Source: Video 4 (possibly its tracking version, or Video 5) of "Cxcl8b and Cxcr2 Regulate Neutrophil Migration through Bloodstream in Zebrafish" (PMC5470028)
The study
The authors cut the tail of anaesthetised zebrafish embryos, either fin only (mild damage) or including a small piece of caudal muscle (severe damage), and test what the chemokines Cxcl8a and Cxcl8b and the receptor Cxcr2 do in neutrophil migration.

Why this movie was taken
It belongs to the Cxcr2 inhibition experiment after severe damage. The embryo is Tg(BACmpx:GFP)i114, injured at about 56–58 hpf; neutrophils are green and vessels are not labelled. If Video 4, it is the control without inhibitor; if Video 5, the embryo was treated with the Cxcr2 inhibitor SB225002 (5 µM). The caption describes a zoom of the caudal vein, but no structure is labelled in the two frames seen. Single panel; 57 frames, printed clock 00:00:00 to 00:04:55, about 5.3 s per frame (methods state 4 s). Clock zero is the start of filming; time since injury and scale are not given.

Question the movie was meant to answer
Do neutrophils travel in the bloodstream after the injury during these 5 minutes, and how many?

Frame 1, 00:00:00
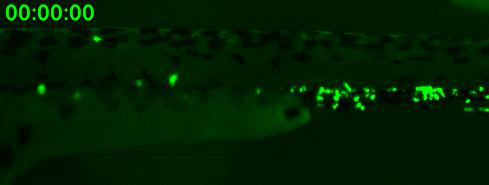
Neutrophils are mostly held in a ventral tail store while a few are scattered through the trunk, and the question is whether the tail wound is sending stored cells into the blood. The mpx promoter drives GFP in neutrophils, so bright cells report where they are. Most are packed in clusters just behind the end of the yolk extension, where the caudal haematopoietic tissue lies. From other work, this niche sits between the caudal artery and the caudal vein plexus, so a released neutrophil can either crawl through tissue or enter venous blood, which flows headward through the posterior cardinal vein to the heart and can return through the aorta.

Damaged tissue can supply Cxcl8 chemokines, which act on neutrophils through Cxcr2; the experiment tests whether this signalling governs mobilisation after muscle is cut. The wound itself is presumably beyond the tailward edge of the view.

A few separate neutrophils lie along the border between trunk and yolk, near the expected course of the axial vessels, and could be circulating, attached to vessel walls or in tissue. One near the dorsal margin is far from those vessels and probably in tissue. At the tailward limit, ventral to the store, signal is already drawn out into a trail, as expected of a cell moving during exposure. With vessels unlabelled, one frame cannot settle the rest; fast, directed displacement along the vessel path would indicate transport by blood.

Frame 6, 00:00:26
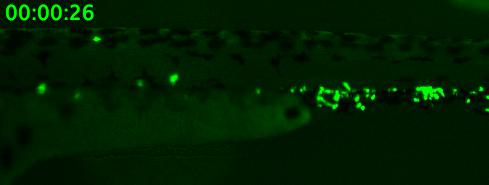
Two neutrophils are travelling headward at once, one through the tail and one through the trunk, so venous flow is probably already carrying several cells. The bright one follows the ventral edge of the caudal haematopoietic tissue, where the caudal vein should run. It enters from the tailward side as a trail, passes beneath the posterior cluster, and reaches the anterior cluster by 15 s. It barely advances at 21 s; at 26 s a curved trail crosses that cluster toward the yolk extension.

The second is much fainter, probably deeper or under pigment. It runs along the trunk-yolk border, where the posterior cardinal vein should lie, from midway along the yolk extension at 0 s to the most headward resident by 26 s, at roughly one cell length per second.

Each tail trail starts about where the last ended, so its length is motion blur, not cell shape. Several cell lengths in 5 s is far too fast for crawling. If a neutrophil is about 10 µm, it is also far below the 250 to 750 µm/s of free flow in venous intersegmental vessels of other embryos (PMC6294260). With the pause, this suggests rolling or brief adhesion, although slow local flow is possible.

Almost all stored and scattered cells stay put, so neither traveller visibly came from them.

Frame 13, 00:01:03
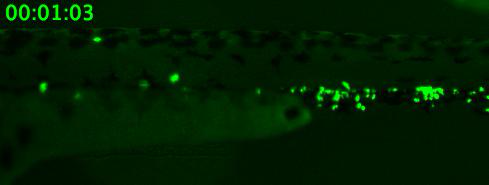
The bright travelling neutrophil leaves the haematopoietic niche and drifts on into the trunk, probably passing from the caudal vein plexus into the posterior cardinal vein. It emerges from the headward side of the anterior cluster at 31 s, lies above the tip of the yolk extension at 36 s, and then appears as weak spots progressively farther headward, reaching the region just tailward of and beneath the bright trunk neutrophil at 63 s. Its trunk speed is a little over half a cell length per second, no faster than in the tail, so rolling or sluggish flow remains likely. Its brightness rises and falls along the way, probably as it passes under pigment. The fainter, earlier traveller reaches the headward limit at 31 s and is then gone.

No store cell is swept away. One neutrophil brightens in place just ventral to the posterior cluster between about 42 and 63 s, near the route the traveller used. It may be rising from a deeper plane or pushing toward the vein, but it stays there.

One trunk neutrophil beside the yolk border lengthens and shifts tailward by less than a cell length over 37 s. This slow pace fits crawling, in tissue or along a vessel wall; one short shift cannot establish wound-directed migration.

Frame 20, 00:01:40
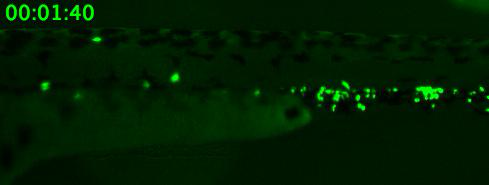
A third neutrophil comes down the aorta and loops through the intersegmental vessels into the posterior cardinal vein, so it is a cell that blood had already carried through the heart. At 79 s one frame holds most of its route: a streak along the probable aorta tailward of the bright trunk neutrophil, a thin trail rising to the dorsal margin, a short run there, and a bright spot heading down the next vessel tailward. At 84 s a bent path completes the descent, its bend pointing headward as vessels following the chevron-shaped somite boundaries do.

The loop takes about 5 to 10 s, but on reaching the vein the cell slows sharply: at 89, 95 and 100 s it lies only a few cell lengths farther headward each time. Rolling on the vein wall would explain this contrast better than free flow.

The first bright traveller is still visible as a weak spot in the trunk vein at 74 and 79 s, so it cannot be the cell in the aorta. The faint traveller, which had left by then, could have returned. Passages therefore need not equal fresh releases.

The cell ventral to the posterior cluster becomes fully bright but stays put. The stored clusters remain almost unchanged, while the most headward trunk cell shifts slightly tailward, at a crawling pace.

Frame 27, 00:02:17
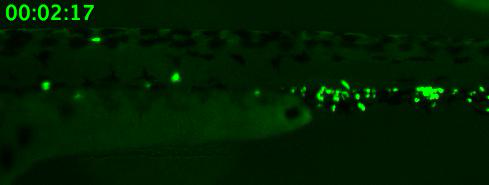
A neutrophil is being carried headward along the trunk-yolk border, where the posterior cardinal vein should run, continuing the descent seen before. Successive signals lie farther headward: beneath the bright trunk neutrophil at 105 s, past its neighbour at 110 s, as a streak near the next resident cell at 115 s, and beneath the most headward cell at 126 s. A last faint signal lies at the headward limit at 131 s and is gone by 137 s.

Advancing several cell lengths every 5 s, about one cell length per second, rules out crawling. The modest, fairly regular steps fit rolling along the wall or slow venous flow. This cell is brighter and travels slightly more ventrally than the two earlier trunk travellers, so it may lie shallower or use another part of the vein.

Two separate signals at 110 and 115 s could be two cells travelling close together, or one cell caught twice if each image combines focal planes, so the count is uncertain.

The resident neutrophils it passes stay behind, and the stored clusters barely change. One trunk cell dims and shifts slightly tailward, perhaps crawling deeper.

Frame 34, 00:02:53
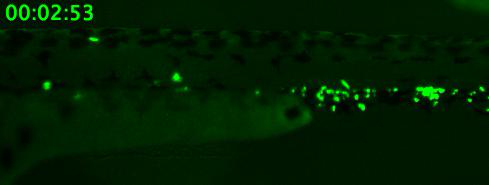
A neutrophil again arrives through the aorta, loops over the dorsal trunk and turns headward into the posterior cardinal vein. At 152 s a faint broken trail runs along the probable aorta from the headward limit to just headward of the anterior cluster and starts up an intersegmental vessel there. At 158 s the trail continues headward along the dorsal longitudinal vessel and down a bent path, ending beside the same stationary neutrophil as before. This order gives the direction: arterial ascent, then venous descent.

The ascending limb lies tailward of the descent, whereas the previous cell ascended headward of it. A venous vessel flanked by arterial ones is the usual arrangement (PMC6294260). The upper parts of the two descents are slightly offset, so they may use one vessel or the left and right members of a pair. About 74 s separates the descents, enough for one cell to recirculate, though two cells remain possible.

In the vein the cell again slows: weak signals step headward and a short streak lies beneath the bright trunk neutrophil at 173 s.

The dim trunk neutrophil creeps tailward and dorsally by about a cell length. Near 158 s it looks two-part; its headward part then fades as the tailward part persists. It may be squeezing through a tight space, though overlying pigment could also split its signal.

The cell ventral to the posterior cluster draws back toward it, and no fresh release is evident.

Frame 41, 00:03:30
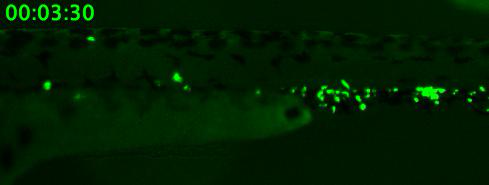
A neutrophil comes into view just ventral and tailward of the bright trunk cell, while the traveller drifts on along the probable posterior cardinal vein. The new cell is first distinct at 173 s, at the tailward end of the traveller's streak. It stays there when the traveller moves on and roughly doubles in brightness between 178 and 200 s. It may have been carried in and arrested, crawled up from a deeper plane, or emerged from under pigment; its fixed position over the vein does not decide between these.

The traveller shows as weak signals at 178 and 184 s, beside the dim resident near the yolk border at 189 s, and as a two-part streak headward of the most headward resident at 200 s, before leaving by about 205 s. Its near-constant pace, somewhat under a cell length per second, fits one cell rolling or drifting in slow flow. The paired signal could again be two cells or one caught twice.

The dorsal neutrophil changes as a crawling cell would: it shortens into a compact form, drawing in its tailward end and shifting slightly headward. This small movement is away from the presumed wound, so not every motile neutrophil is visibly responding to it. Stored clusters show only minor rearrangement, with no clear departure.

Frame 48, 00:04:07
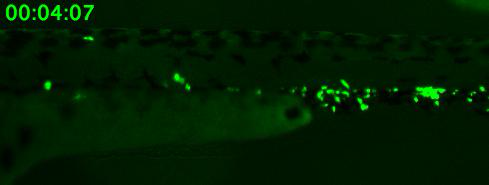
A neutrophil completes a whole circuit of aorta, intersegmental artery, dorsal vessel and intersegmental vein within about one frame. At 242 s weak signals lie along the probable aorta, a trail rises above the headward part of the anterior cluster, runs headward along the dorsal margin and descends a bent path to the familiar stationary neutrophil. By 247 s only a short streak lies headward of it along the yolk border. Both limbs match those of the 158 s passage closely, so the same vessels are used again. Arriving by the aorta means the cell had passed through the heart, so this passage is not a cell just leaving the tail store.

The contrast in speed is the main finding: the arterial and intersegmental route is covered at least ten times faster than the cell now advances in the cardinal vein. Slow whole-body circulation alone would not explain this; rolling or repeated contact with the vein wall probably does, with some help from the wider vessel. The 84 s since the last descent fits one cell returning, though different cells remain possible.

The dorsal neutrophil gradually extends its headward end while the tailward end follows less, continuing the crawling step begun by contraction. The bright trunk neutrophil instead stretches tailward and ventrally toward its neighbour. Stored clusters show only small shape changes.

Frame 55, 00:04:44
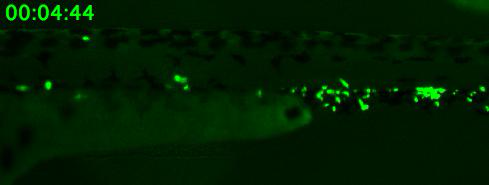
A neutrophil is carried through the posterior cardinal vein to the headward limit of view, continuing the last descent. Weak signals step headward along the yolk border at nearly every frame: beneath the bright trunk neutrophil and its new neighbour at 258 s, past them by 263 s, beside the dim resident at 274 s, and beyond the most headward resident by 284 s. Its pace is slightly under a cell length per second, much like the previous passage, which fits the same rolling or slow venous transport.

At 252 s, a long, faint, broken trail also runs along the probable aorta and caudal artery. Weak pieces lie in the trunk, and its clearest part is dorsal to the posterior cluster and out to the tailward limit; it is gone by 258 s. This is a second neutrophil in much faster blood, because the first is in the trunk vein in the same frame. Arterial flow would carry it tailward, though one trail cannot show direction. Both vessels then carry neutrophils, supporting recirculation.

The dorsal neutrophil stays elongated until about 263 s, then draws in its tailward end while its headward end holds its gain: another crawling step away from the presumed wound. The bright trunk neutrophil redirects its extension tailward. The stored clusters still show no clear departure.

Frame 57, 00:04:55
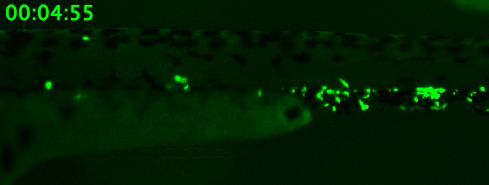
A neutrophil is again carried headward along the ventral edge of the caudal haematopoietic tissue, repeating the first bright traveller's route along the probable caudal vein. It arrives at the tailward limit at 284 s, just beside a resident neutrophil there. At 289 s its trail runs from that limit almost to the posterior cluster; by 295 s the trail continues beneath that cluster and beyond its headward side. The two trails nearly join end to end and are similar in length, so transport is steady, with no pause seen here.

Its origin is uncertain. It enters from farther tailward, since the resident at the limit is still visible after the trail begins and the visible clusters lose no cell. Return of the probable arterial cell seen at 252 s is possible, as is release from tissue nearer the wound.

The earlier traveller dims beyond the most headward resident and is gone by 295 s; at 284 and 289 s both cells are in view, so at least two neutrophils are circulating. This movie shows repeated neutrophil transport in blood, but no clear release from the visible stores and no certain cell count.

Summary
Neutrophils behave here as three groups. Most are stored in the caudal haematopoietic tissue, whose clusters reshape slightly but show no clear departure. A few trunk cells crawl, moving at most a few cell lengths in five minutes. Very few travel along the expected vessel courses, covering several cell lengths per frame, which only blood transport explains well.

Two travellers move headward from the start: a bright one along the probable caudal vein and on through the trunk until 79 s, with a pause near 21 s, and a faint one along the probable posterior cardinal vein until 31 s. Around 79 to 84, 152 to 158 and at 242 s, a cell arrives by the aorta, rises in an intersegmental vessel, crosses dorsally and descends at nearly the same place. Each then drifts headward in the vein, reaching the most headward resident about 40 s later. At 252 s another cell streaks along the aorta, and from 284 s one takes the caudal vein route. The circuit is thus seen in pieces: fast in arteries and intersegmental vessels, slow in veins.

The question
Yes, neutrophils very probably travel in blood. I count six venous passages, the same six paths marked in the study's tracked copy of this movie, plus one aortic trail at 252 s. Passages are not cells. At least two cells circulate, because two are in view together at 0 to 31 s, 79 s, 252 s and 284 to 289 s; two cells going round repeatedly could explain everything, as could seven. Fast cells may also be missed between frames. Vessels are unlabelled, but the bends match the intersegmental vessels in companion embryos that appear vessel-labelled. One companion embryo of similar design shows a single clear venous passage in about the same time. Its treatment is not stated in the file and each movie is one fish, so neither the wound nor Cxcr2 can be shown to cause this traffic.

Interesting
1. Venous travel is slow. Cells cross the aortic and intersegmental loop within one or two frames, yet drift in the cardinal vein at roughly half to one cell length per second, at least ten times slower than the fast route. In other embryos, blood in venous intersegmental vessels moves at 250 to 750 µm/s, with similar flow dynamics in the cardinal vein (PMC6294260). Rolling on the vein wall is the likeliest reason; sluggish flow under anaesthesia would slow arteries too. Confidence is moderate. Imaging red cells and neutrophils together at high speed, with adhesion blocked, would test it.

2. Descents recur after 74 and 84 s, and the last two use the same loop. One cell may be recirculating, with an adhesive venous leg setting the period. Confidence is low, from three events. Photoconverting one neutrophil would test this.

3. Three trunk neutrophils come together. The dim cell creeps tailward until it lies beside the bright cell by 295 s, and another appears just ventral to them at about 173 s as a traveller passes, then brightens. It could have arrested from blood, risen from depth or emerged from under pigment. The gathering could reflect local signalling, a shared path or chance. Labelled vessels and focal stacks would separate these.

4. The dorsal neutrophil crawls headward in contraction and extension steps, away from the presumed wound, while the most headward resident shifts tailward. It may be patrolling, out of range, or returning. The motion is fairly certain, the meaning unknown. Tracking before and after injury would help.

